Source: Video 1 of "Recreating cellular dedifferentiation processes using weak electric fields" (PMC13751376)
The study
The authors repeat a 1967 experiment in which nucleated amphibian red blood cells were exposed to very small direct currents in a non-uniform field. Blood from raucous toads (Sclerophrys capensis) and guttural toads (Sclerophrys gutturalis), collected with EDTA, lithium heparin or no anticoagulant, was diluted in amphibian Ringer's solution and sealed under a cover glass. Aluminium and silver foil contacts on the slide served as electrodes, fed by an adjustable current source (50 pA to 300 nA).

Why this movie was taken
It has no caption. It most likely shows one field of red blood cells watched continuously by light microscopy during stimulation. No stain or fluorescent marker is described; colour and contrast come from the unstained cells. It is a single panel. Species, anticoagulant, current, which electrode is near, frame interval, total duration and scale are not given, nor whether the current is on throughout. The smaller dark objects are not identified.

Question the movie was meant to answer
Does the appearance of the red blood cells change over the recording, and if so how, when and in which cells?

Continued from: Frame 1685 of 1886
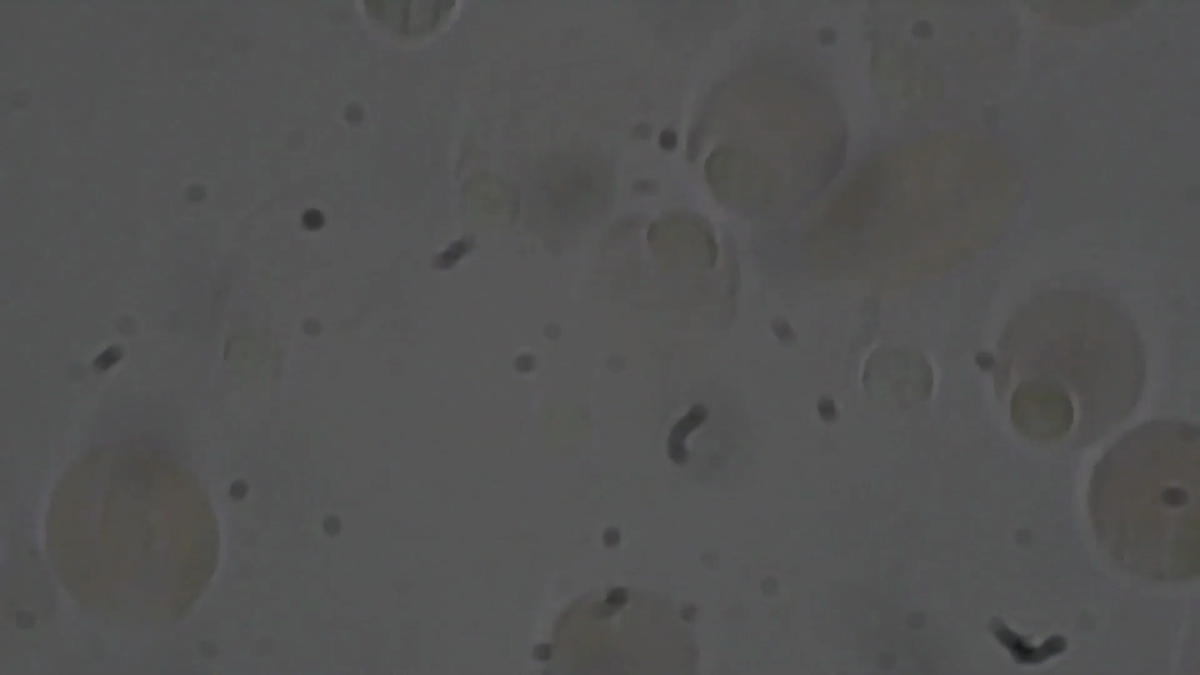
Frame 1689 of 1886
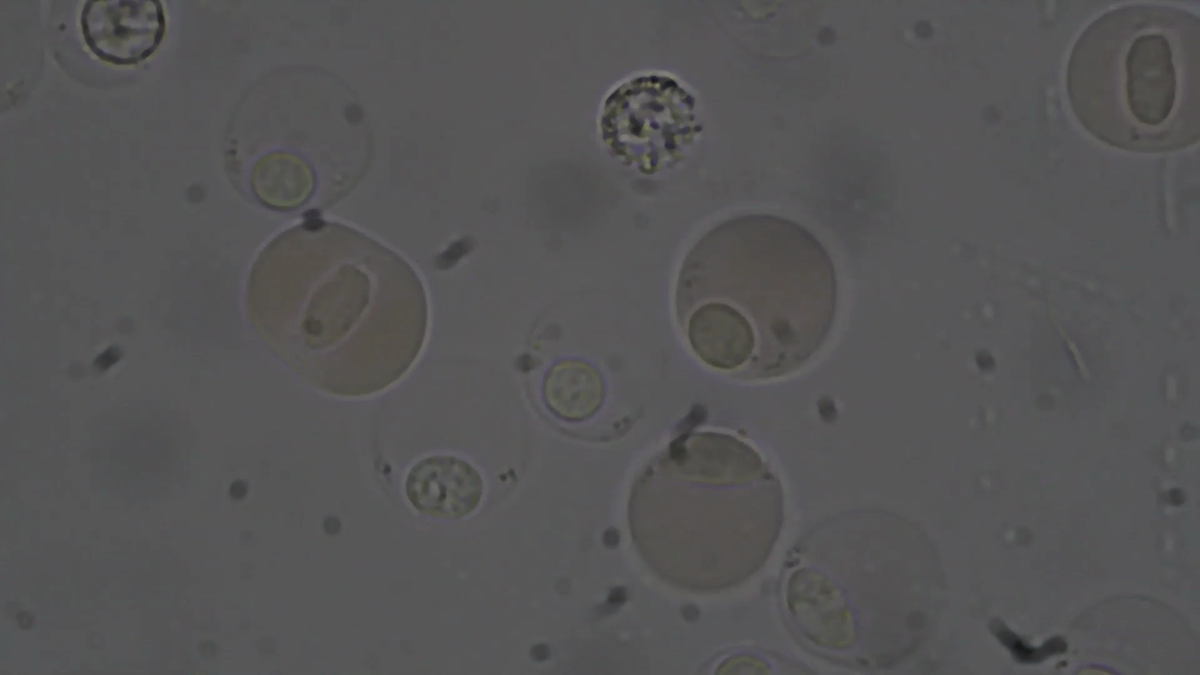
The followed red cells probably do not change state in this brief interval; the slide returns to them and focus recovers. The central cell keeps its haemoglobin around a smooth, round nucleus at the rim, with granules along the nearby membrane and a few farther around the edge, which fits shedding of membrane or cortical material while the cell still holds its pigment. The cell below it keeps a dome-shaped nucleus and its tint. The upper-left holdout remains longer across its slim nucleus than along it.

The ghosts show that nuclei do not share one end state. Some are round and fairly even, one is coarsely clumped, and a lower-right ghost keeps an oval, clumped nucleus, again indicating that full nuclear rounding is not required for haemoglobin loss. A dark-rimmed, coarsely textured round body inside a faint envelope at the upper-left edge may be a ghost nucleus with chromatin gathered at its edge, though a leukocyte is possible. The dark spots over the central cell and the holdout's nucleus belong to the optics.

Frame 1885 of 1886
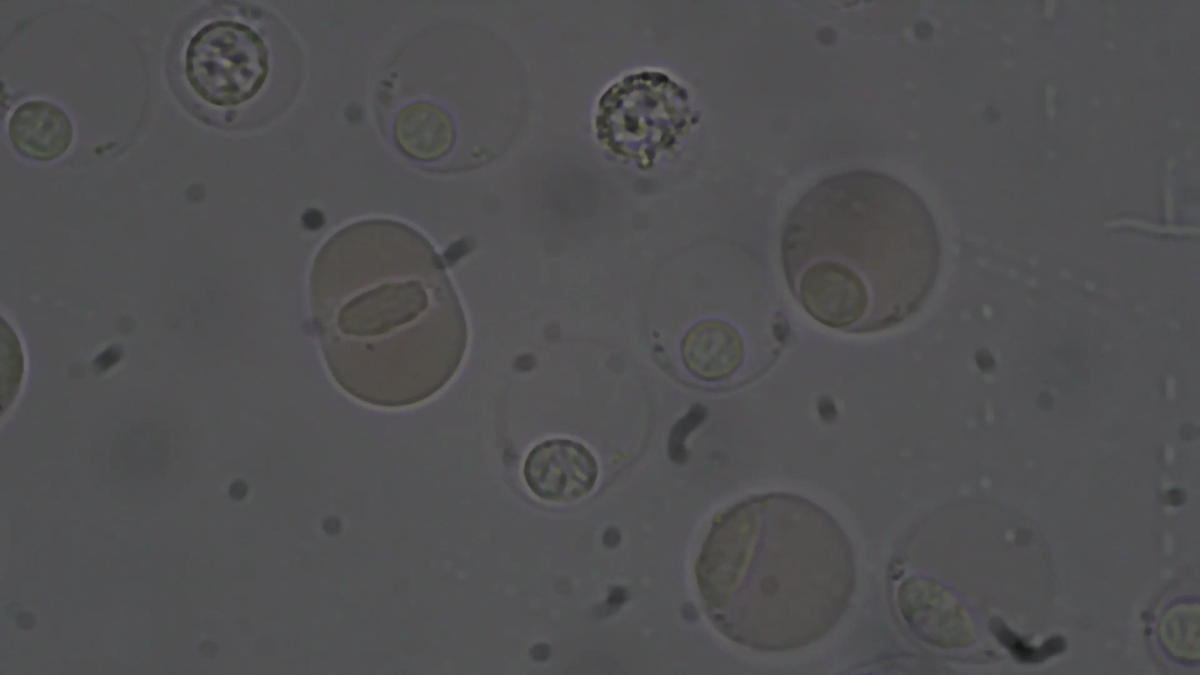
The red cells end the recording still advancing along the injury sequence, with no abrupt new lysis. The upper-left holdout narrows along its slim nucleus and lengthens across it, early in the interval and then more slowly. Its pale streaks at the nuclear tips again fit folds or tethers pulling the rim inward once the marginal band has failed, and its tint holds or deepens slightly. The lower cell turns so that its dome-shaped nucleus swings around with the granules and membrane, so the nucleus is probably wedged or bound against the rim. The central cell keeps its round rim nucleus and stays tinted, but its pigment slips by about a tenth while the holdout's does not, so it probably leaks slowly.

The ghosts drift with unchanged nuclei. The coarsely textured body is now fully in view, central in a round, pale envelope; its larger nucleus leaves ghost or leukocyte open. The spiky cell barely moves while red cells slide past, suggesting firm attachment to glass and favouring a leukocyte or thrombocyte.

No followed cell regained its ellipse. The movie shows progressive, unequal injury; without a control, it cannot assign that to current.

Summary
Toad red cells are flattened, nucleated ellipses. In other nucleated red cells a marginal microtubule band runs around the rim (PMC9687212) and, with the membrane skeleton, probably holds this shape, while ion transport sets volume. At frame 1 most cells are smooth ellipses with hidden nuclei, and one is already rippled and paler. By frame 57 one cell exposes its nucleus; it fades from about 215 and is nearly a ghost by 265, probably by colloid-osmotic lysis. Milder nuclear exposure then spreads. Cells become pointed by 457 and rounded by 697, still holding haemoglobin. Nuclei slim as their cells lengthen across them, in one cell by 697 and in two more by 961, then plump or round and often lie at the rim. Haemoglobin leaves at different points on this course: abruptly at first in two cells, just after 697 and at 1381 to 1397, and more slowly in others. Ghost envelopes and nuclei persist. The last followed holdout rounds by 1521 and has a slim nucleus at 1885. The likely process is membrane leak and failing cytoskeletal support, with each cell entering at its own time. No followed cell regains its ellipse.

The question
Yes: appearance changes in every red cell that could be followed for long, though cells drift and the slide is moved, so some identities are uncertain. The movie shows how clearly, through frames 57, 265, 457, 697, 961, 1141, 1269, 1397 and 1885: exposed nucleus, pointed then rounded outline, displaced and rounded nucleus, and loss of tint. The order of shape changes is shared; the timing of haemoglobin loss is not. "When" is answered only in frames, because the interval is unknown. "Which cells" is answered partly: neighbours differ sharply, and smooth ellipses still appear at 761 and 1285. The movie does not show that current causes the change. It lacks a control, current record and electrode position, so confinement, pH or osmotic drift remain possible. It shows progressive injury; dedifferentiation and division are not demonstrated.

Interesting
First, haemoglobin loss and nuclear rounding have no fixed order. The lower-left cell was mostly drained with an oval nucleus (461), and the cell below the first responder leaked from 701 with a slim one; in the central cell the nucleus reached the rim and shortened (1269 to 1401) before its tint declined. In two cells the leak began within a few frames, as a waist vanished or a clear cap opened and the nucleus thickened. Haemolysis also starts abruptly in electroporated human red cells (PMC10097772). I am fairly confident of the order, less of the cause. A membrane-impermeant dye with single-cell haemoglobin absorbance would test it.

Second, cells lengthen across slim nuclei with pale tip streaks (697, 961, 1885). Tethers or folds may restrain the rim after the marginal band fails. The shape change is clear, the mechanism a guess. Tubulin and vimentin staining, or taxol and nocodazole, could test it.

Third, neighbours in nearly shared fluid differ widely (761, 1285), suggesting cell-specific thresholds, perhaps set by age. I am moderately confident, since local exposure could differ. Density-sorted cells, with current on, off or reversed at mapped electrode distances, would separate these.

